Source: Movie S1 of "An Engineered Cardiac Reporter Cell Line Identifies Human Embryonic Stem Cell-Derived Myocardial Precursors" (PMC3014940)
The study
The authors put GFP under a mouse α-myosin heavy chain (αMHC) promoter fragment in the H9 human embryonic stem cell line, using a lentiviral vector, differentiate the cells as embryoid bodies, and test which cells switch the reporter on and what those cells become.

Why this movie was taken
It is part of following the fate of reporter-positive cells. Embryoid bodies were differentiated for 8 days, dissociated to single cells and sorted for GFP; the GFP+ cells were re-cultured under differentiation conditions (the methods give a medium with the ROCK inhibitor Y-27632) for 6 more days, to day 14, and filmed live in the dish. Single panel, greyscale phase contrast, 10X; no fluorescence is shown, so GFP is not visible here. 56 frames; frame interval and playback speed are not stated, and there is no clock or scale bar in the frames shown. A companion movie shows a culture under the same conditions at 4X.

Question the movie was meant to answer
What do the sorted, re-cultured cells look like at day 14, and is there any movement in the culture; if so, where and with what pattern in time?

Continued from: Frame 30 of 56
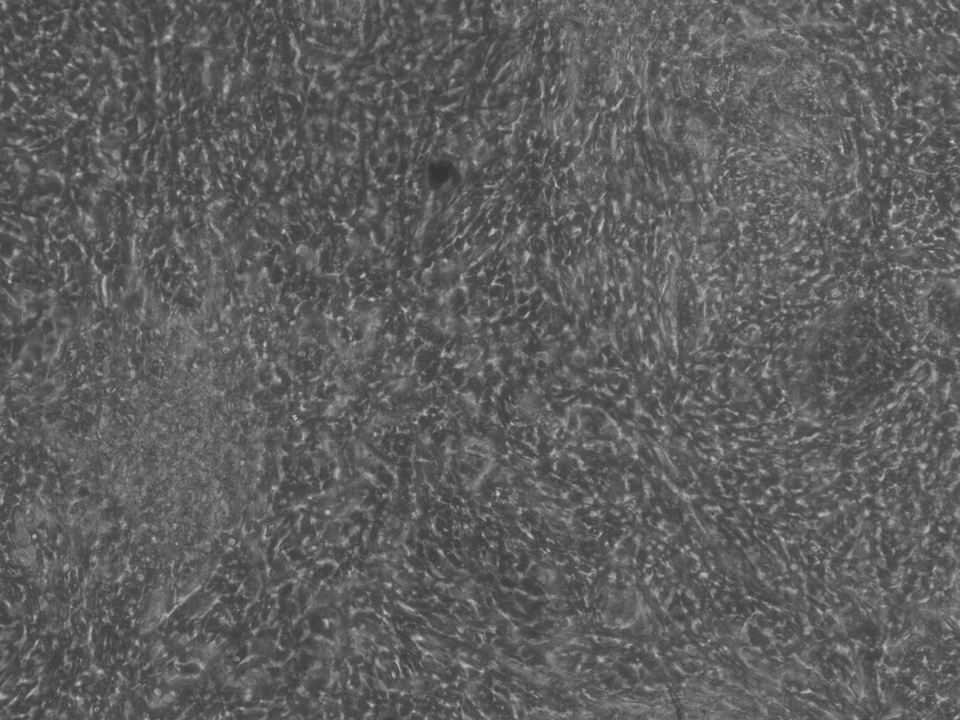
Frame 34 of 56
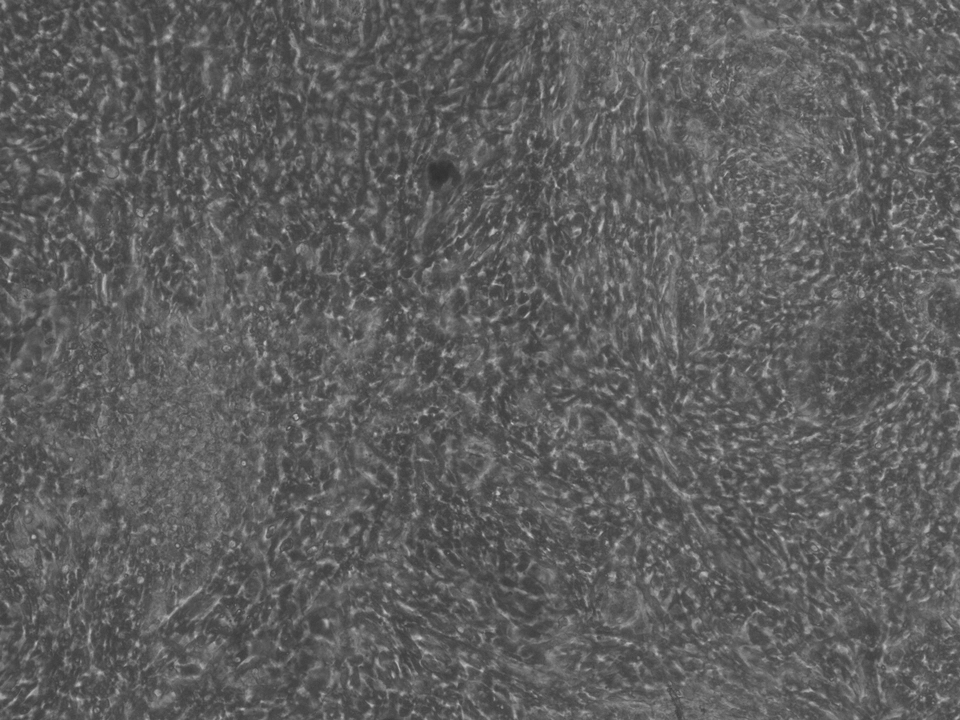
The contractile patch finishes relaxing and then rests. By frame 31 small bodies above the patch have moved slightly further up and those below slightly further down, leaving under a tenth of the beat's inward movement; the last few per cent fade over the next two or three frames. The release therefore has a large fast part and a small tail, much like the first beat, whose margin was almost but not fully back one frame after shortening. The tail could reflect the last calcium leaving the cells as crossbridges detach, or slower viscoelastic recoil of the attached sheet; position alone cannot separate these. The sites beside the textured area and in the far corner show the same tail, which favours something general to the tissue.

No site then shows an after-contraction, so each action potential seems to yield one twitch, and the aligned tracts between them are still. Only five frames have passed since onset, so this quiet is expected; a similar cycle would bring the next beat around frames 39–40.

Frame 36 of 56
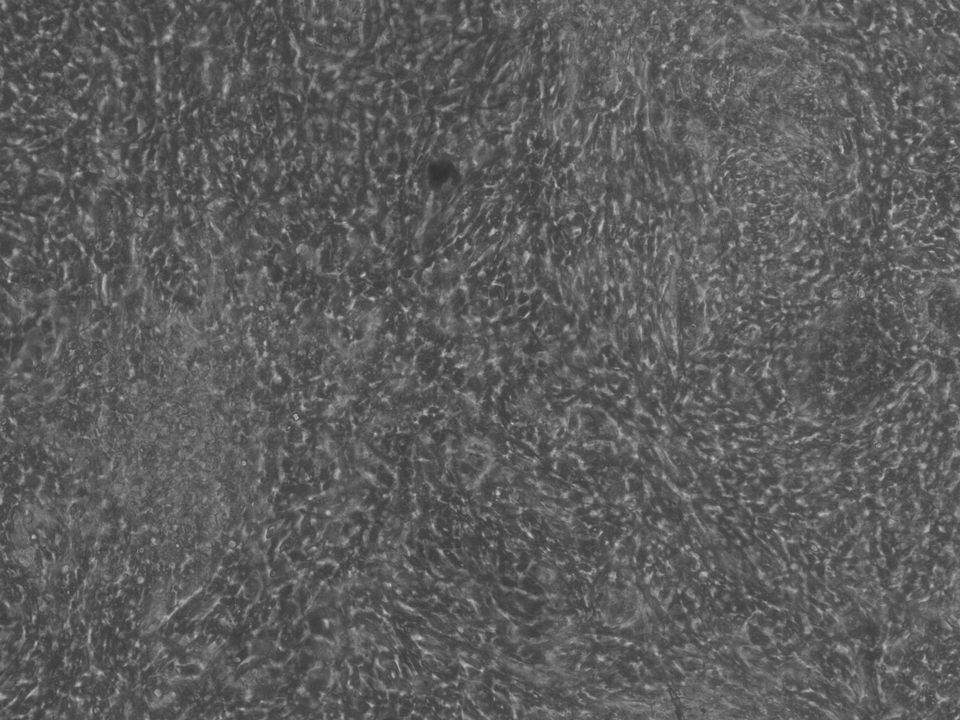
The contractile patch stays in diastole, with no visible change through frame 36. The small bodies around its margin, which move inward with every beat, keep their resting positions, and the aligned tracts around it are still. Seven frames after the third onset, this is still within the ten- to eleven-frame cycle, so the quiet neither supports nor weakens a regular rhythm. It does extend the run of single twitches without an extra beat. Calcium is probably low in these cells while pacemaker-like members drift toward threshold, though neither is visible.

The sites beside the finely textured area and in the far corner are equally still, and the dense dark patch between them keeps its place. Neither beats on its own during the first patch's rest. Sites that shorten together and also stay silent together are more likely to share one excitation than to run separate rhythms, although the shared silence alone would not show this.

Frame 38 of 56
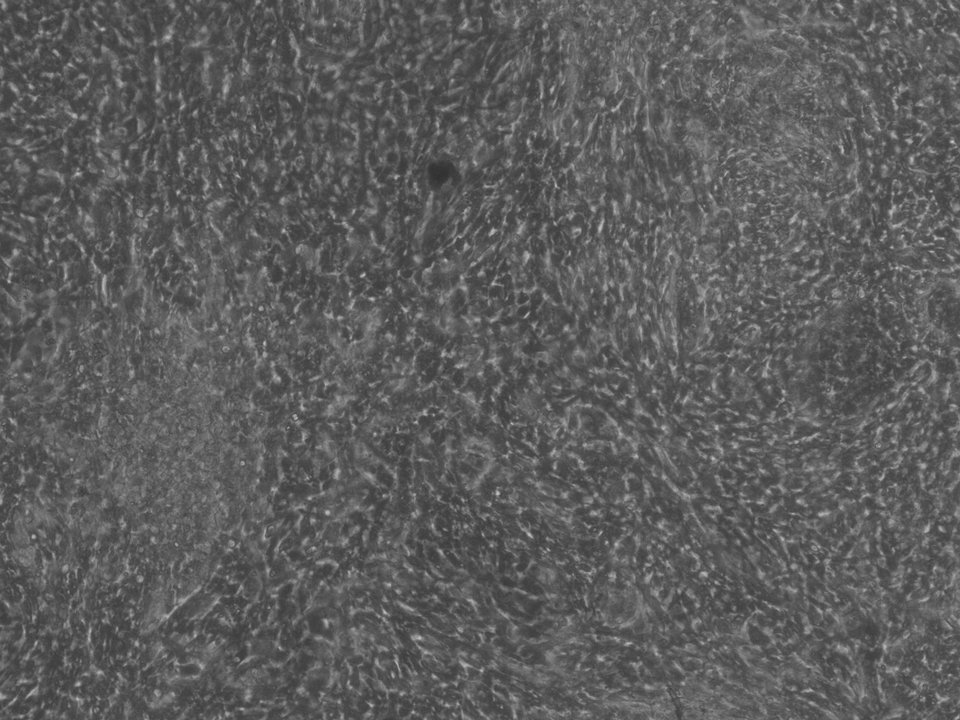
The contractile patch probably begins its fourth beat in frame 38, and it does so alone. Its margin is still at rest through frame 37. In frame 38, small bodies above, below and on its right edge all move slightly inward, and those on its left about half as far. This is only about a seventh of the third beat's displacement, but it points to the patch's centre from every side, which flicker would not explain. Cells beyond the margin are drawn faintly toward the patch as well. Calcium may just be rising and the first crossbridges pulling.

The sites beside the finely textured area and in the far corner have not begun to shorten, so the frame has caught an order among them. Excitation may have started in or near the patch this time, or arrived from out of view on that side. This differs from the second beat, where the patch lagged. A shorter delay between excitation and shortening could also put it first, but a fixed delay would not explain the change.

If this is the onset, it comes about nine frames after the third. Gaps near ten, eleven and nine frames, each uncertain by about a frame, fit a roughly regular spontaneous pacemaker.

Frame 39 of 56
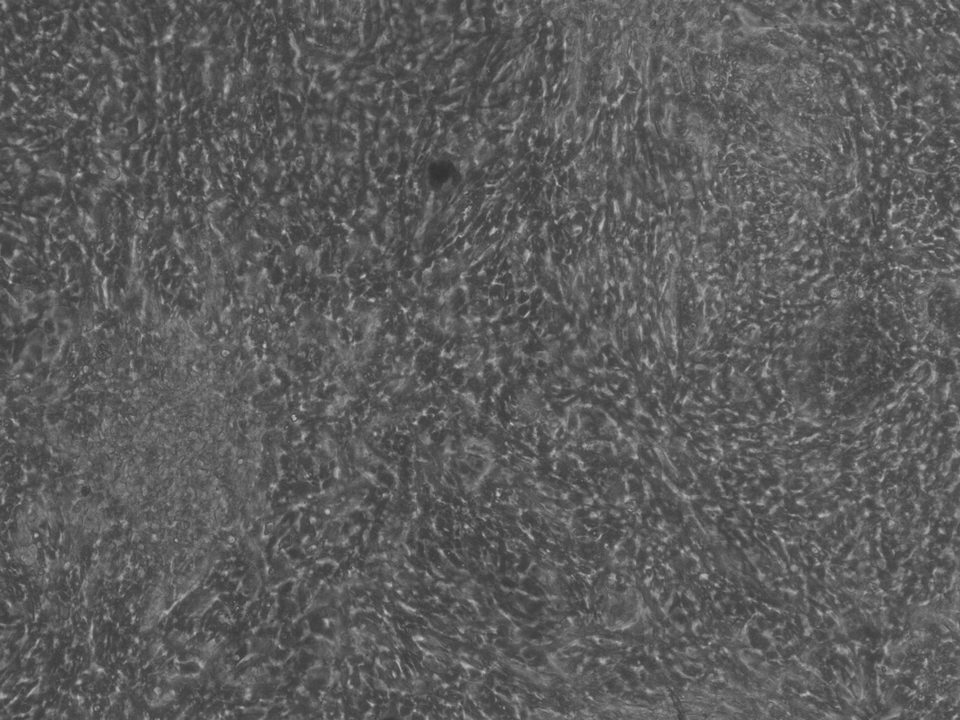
The contractile sites are now all in strong contraction, which confirms that the slight inward pull in frame 38 was the start of the fourth beat. Small bodies above the granular patch move down, those below move up and those on its left move right. Bodies on its right edge shift slightly left, and cells farther right stay almost still. Catching a weak pull and then a strong one shows that force builds over part of a frame rather than in a jump. Calcium has probably risen through the coupled cells, letting more crossbridges attach, or more cells have joined as excitation spread.

The sites beside the finely textured area and in the far corner went from rest to about four-fifths of their third-beat displacement in this one frame, following the patch, which itself stands at about seven-tenths. The lag between sites is therefore shorter than one frame interval. A short lag, with the patch leading, fits an impulse spreading across the sheet.

Strong shortening appears in frames 8, 18, 29 and now 39. Three gaps of ten to eleven frames strengthen the case for a roughly regular spontaneous pacemaker; the nine-frame gap mentioned earlier probably reflects catching this beat unusually early.

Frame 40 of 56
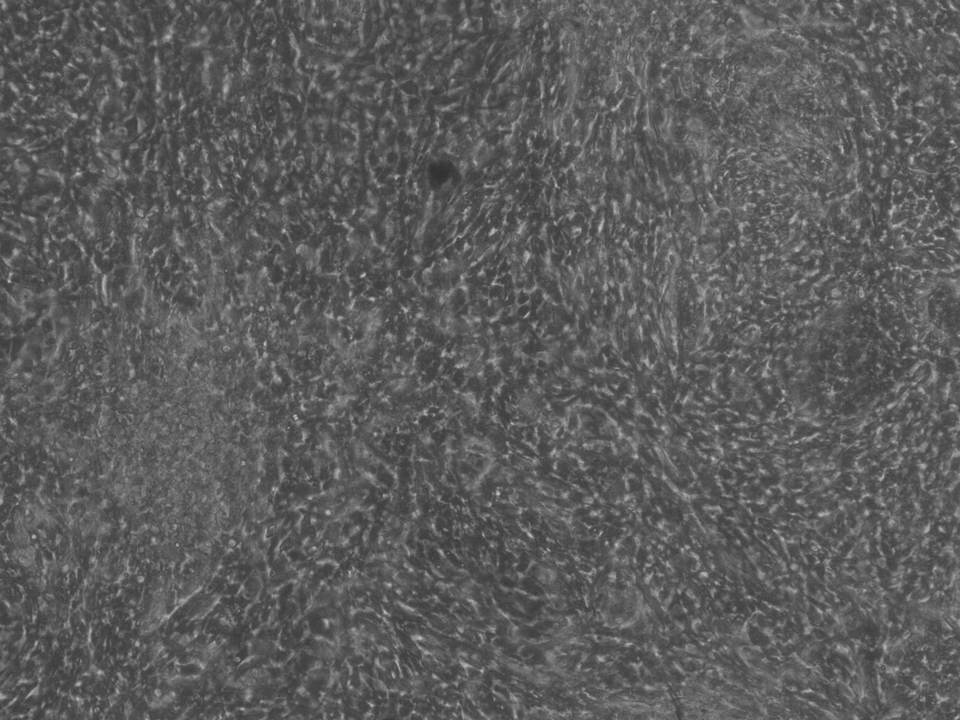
The contractile patch relaxes, ending its fourth beat. Small bodies above it move back up, those below move down, those on its left move left and one on its right margin moves right. Cells farther to the right shift little, so the release is again local. One frame undoes most of the shortening, leaving about a tenth of the usual inward movement, the start of a small tail like the one after the third beat. Calcium is probably being cleared from the coupled cells together, so crossbridges detach and the stretched sheet recoils.

This beat was caught at weak onset, strong shortening and release in three successive frames, a brief twitch like the others.

The sites beside the finely textured area and in the far corner release in the same frame and to the same extent, also keeping about a tenth. The patch, which moved first in frame 38, is no longer behind them in relaxing, as it was after the second and third beats. That is what would follow if excitation took a different route this time and reached the patch earlier, although one frame per phase is coarse evidence.

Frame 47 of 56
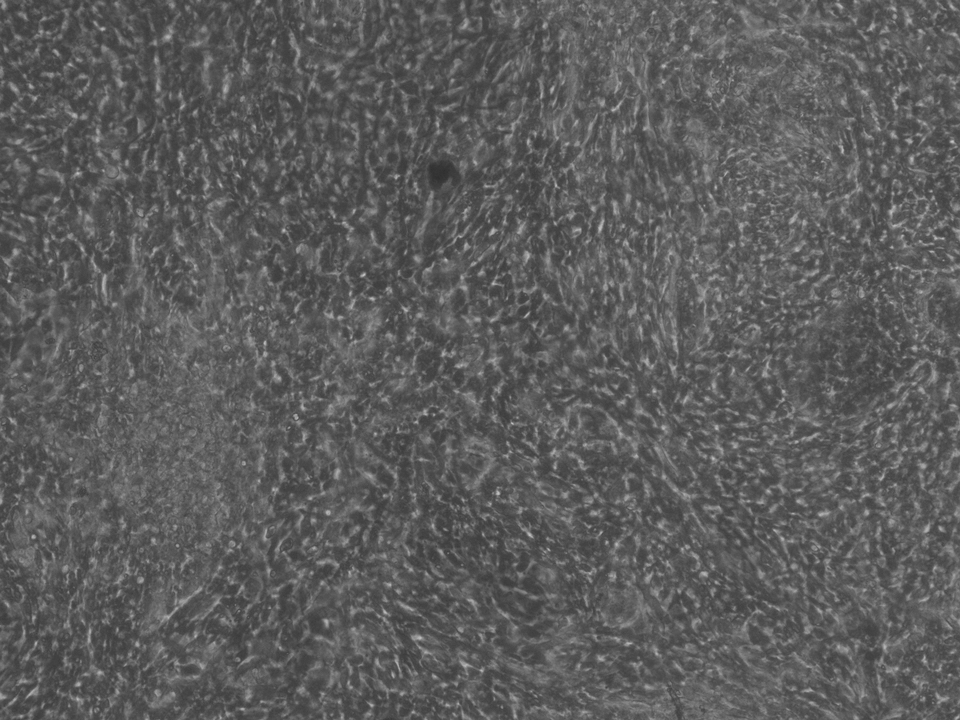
The contractile patch finishes relaxing and rests in diastole after its fourth beat. About a tenth of the usual inward movement remained in frame 40; it falls to a few hundredths by frame 41 and fades over the next two frames, after which cells around the margin hold their places through 47. The small slow tail seen after the third beat therefore recurs, from detaching crossbridges or from viscoelastic recoil of the sheet.

Without an extra twitch or residual shortening, calcium is probably staying low and most crossbridges detached, while any pacemaker-like cells depolarise toward threshold. Frame 47 is eight frames after strong shortening, so this quiet is expected; a similar cycle would bring strong shortening near frames 49–50, perhaps with a weak onset just before.

The sites beside the textured area and in the far corner relax along the same course and are equally still at frame 47. None fires between the shared beats, as expected if they are driven together.

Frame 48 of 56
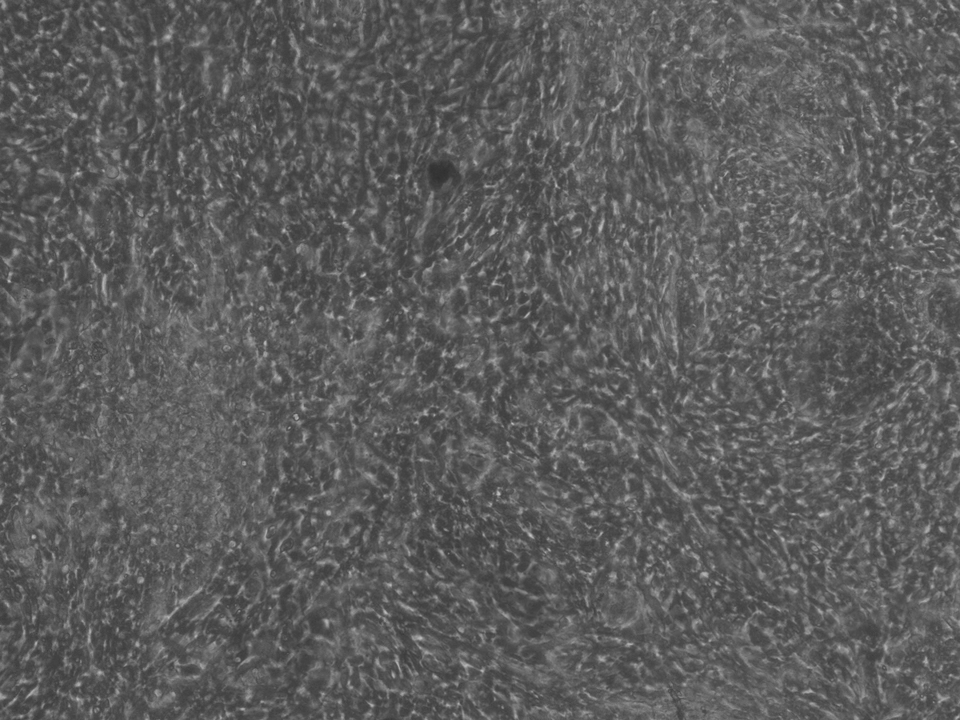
The fifth beat begins in frame 48, but not in the granular patch. Cells in the far corner, beyond the dense dark patch, start to converge on their own centre, reaching about a quarter of their third-beat displacement. The curved, aligned tracts along the neighbouring edge are drawn by a similar fraction toward a site out of view. The granular patch is still at rest, without even the weak pull that opened the fourth beat in frame 38, and the site beside the textured area has scarcely begun.

The leading site has therefore changed: the patch moved first in beat four, and the far corner moves first now, ten frames later. A fixed difference in twitch speed cannot produce that reversal. More probably the sheet holds at least two places that can start a beat, each depolarising spontaneously, and whichever reaches threshold first sets off the rest. The starting cells could also lie outside the view, with the impulse entering from different sides. In another embryonic stem cell-derived sheet the starting point was stable over 20 minutes, though it moved over days (PMC5339708), so switching between successive beats is not the rule. Voltage is not visible, so the starting cells are inferred only from which tissue shortens first.

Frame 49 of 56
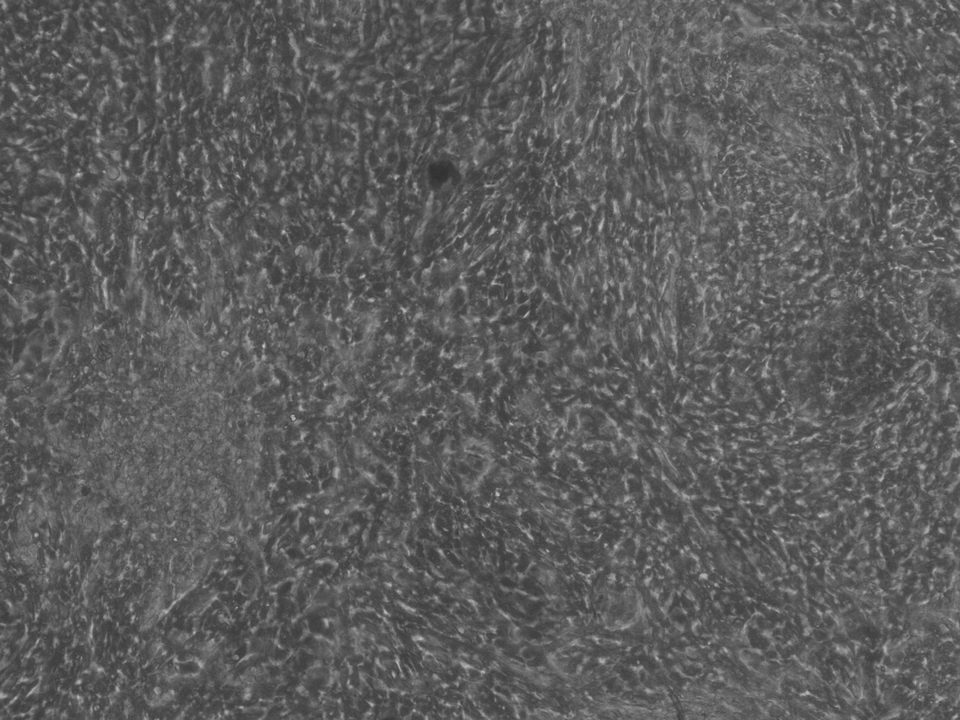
The contractile patch joins the fifth beat, going from rest in frame 48 to strong shortening in frame 49, about four-fifths of its third-beat displacement. Small bodies above it move down, those below move up, those on its left move right and those on its right margin move left, while bodies farther right shift much less. The far corner, which started in frame 48, and the site beside the finely textured area are also strongly shortened, so the whole set is active within one frame of the first movement.

Strong shortening now falls in frames 8, 18, 29, 39 and 49. Gaps of 10, 11, 10 and 10 frames make a regular spontaneous rhythm the best reading. It stays regular although the patch led the fourth beat and the corner led this one, which suggests sites that keep one another in step: probably whichever reaches threshold first excites the others through gap junctions before they fire on their own.

The tissue between the sites shortens little. In other cultures fibroblasts can link separate groups of cardiomyocytes electrically, with slower conduction (PMC3123623), so non-contracting cells could carry the signal here; thin muscle strands are also possible.

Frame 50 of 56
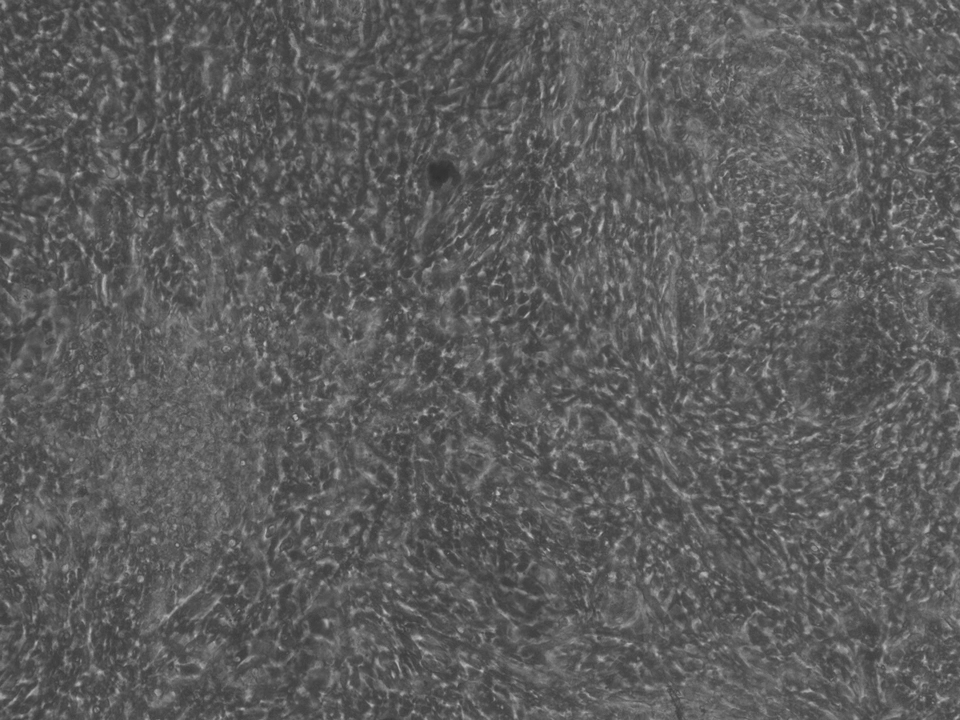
The contractile patch relaxes, ending its fifth beat within about one frame. Small bodies above it move back up, those below move down, those on its left move left and one on its right margin moves right, so the whole patch lengthens together. Calcium is probably being cleared from the coupled cardiomyocytes at much the same time, letting crossbridges detach and the stretched sheet recoil. About a tenth of the usual inward movement is left, as after the fourth beat.

The recoil fades with distance: the right-margin body returns furthest, and bodies beyond it move progressively less. That gradient supports the view that the patch's immediate neighbours are passively tethered to it and tugged by it, although weak contraction of their own cannot be excluded.

The sites beside the finely textured area and in the far corner release in the same frame and to a similar extent. The twitch is brief at every site relative to the ten- to eleven-frame cycle. Although the corner began this beat in frame 48 and the patch did not, they finish almost together; the delay between them is short compared with the time each takes to relax.

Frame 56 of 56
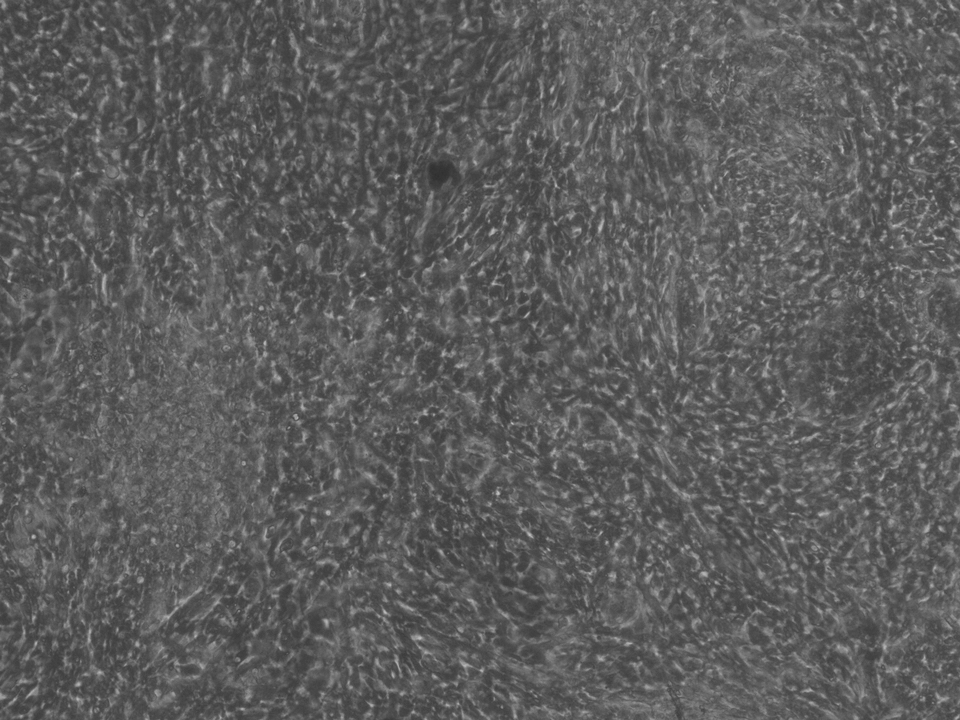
The contractile sites finish relaxing and rest in diastole to the end. About a tenth of the usual inward movement remained at frame 50; it fades over two or three frames, the same small tail as after earlier beats, and no after-contraction follows. Frame 56 is only seven frames after the fifth strong contraction, so the recording stops before a sixth beat would be due, near frames 58–60. Calcium is probably low and most crossbridges detached while pacemaker-like cells depolarise again, though neither is visible.

Across the movie, the granular patch, the site beside the textured area and the site in the far corner shortened together five times at intervals of about ten frames, resting between brief twitches. The patch led the fourth beat and the corner the fifth. This makes spontaneously beating cardiomyocytes in several coupled groups the best reading, so some sorted cells or their descendants probably built working contractile machinery by day 14. The tissue between the groups moves mainly because it is tugged; it may hold immature cardiomyocytes or other lineages, which phase contrast cannot distinguish. Without a frame interval, the beating rate cannot be calculated.

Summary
Descendants of sorted αMHC-GFP+ cells have formed a confluent sheet by day 14. At least three sites in it contract rhythmically and nearly together: a finely granular patch, a site at the edge of the view beside a finely textured area, and one in the far corner beyond a dense dark patch. Tracts near that corner are also pulled toward a point out of view. Strong shortening falls in frames 8, 18–19, 29, 39 and 49; in the fullest beats the granular patch loses about a tenth of its area. Most of each twitch is undone in about one frame, a small tail fades over two or three more, and all sites then rest. The order changes: the granular patch starts first in frame 38, the far corner in frame 48.

The best model, from known cardiac physiology, is that pacemaker-like cells in more than one place drift toward threshold, the first to fire excites the rest through gap junctions, calcium engages myosin at each site, and calcium removal and elastic recoil restore its length. None of those steps is visible here. Cells just outside the sites are tugged less with distance, as passive tethering would produce. Tissue that clearly shortens occupies only about a tenth of the field.

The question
The movie answers the question clearly for appearance and movement, but only partly for identity. At day 14 the cells form a dense sheet of swirling, aligned tracts interrupted by granular patches. Movement is multifocal and roughly periodic, with onsets near frames 8, 18, 29, 38 and 48, recovery mainly in frames 9, 20, 30–31, 40 and 50, and rest between. The rate is unknown without a frame interval. Spontaneous brief twitches favour cardiomyocytes, but no GFP, sarcomere or lineage marker is shown. One field cannot give the fraction of sorted cells that beat, exclude contaminating cells as the source, or identify the quiet cells. The companion 4X movie also shows many foci shortening within a frame or so of one another, so this field is not unusual.

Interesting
1. Separate sites beat together across tissue that scarcely shortens. Confidence in the synchrony is high, in its cause moderate. Gap-junction conduction through thin muscle strands or non-muscle cells is likeliest, since fibroblasts can link cardiomyocyte groups electrically in culture (PMC3123623); mechanical pulling could contribute. Calcium imaging with a gap-junction blocker, then a myosin inhibitor such as blebbistatin, would separate these.

2. The leading site switches between beats four and five. In the companion movie, too, the foci on one side lead some beats and those on the other side lead others. Confidence in the order is high, though each switch rests on single frames. Competing pacemakers, or impulses entering from outside the view, could explain it; in another stem cell-derived sheet the starting point was stable over 20 minutes (PMC5339708). Fast voltage imaging of the whole dish would distinguish them.

3. Contraction is confined to patches while the tracts between stay nearly passive. Confidence in the pattern is high, in its cause low. GFP+ cells may have been multipotent or mixed, or some may simply be immature. Staining the filmed field for cardiac troponin, smooth-muscle and fibroblast markers, plus single-cell cloning, would test this.

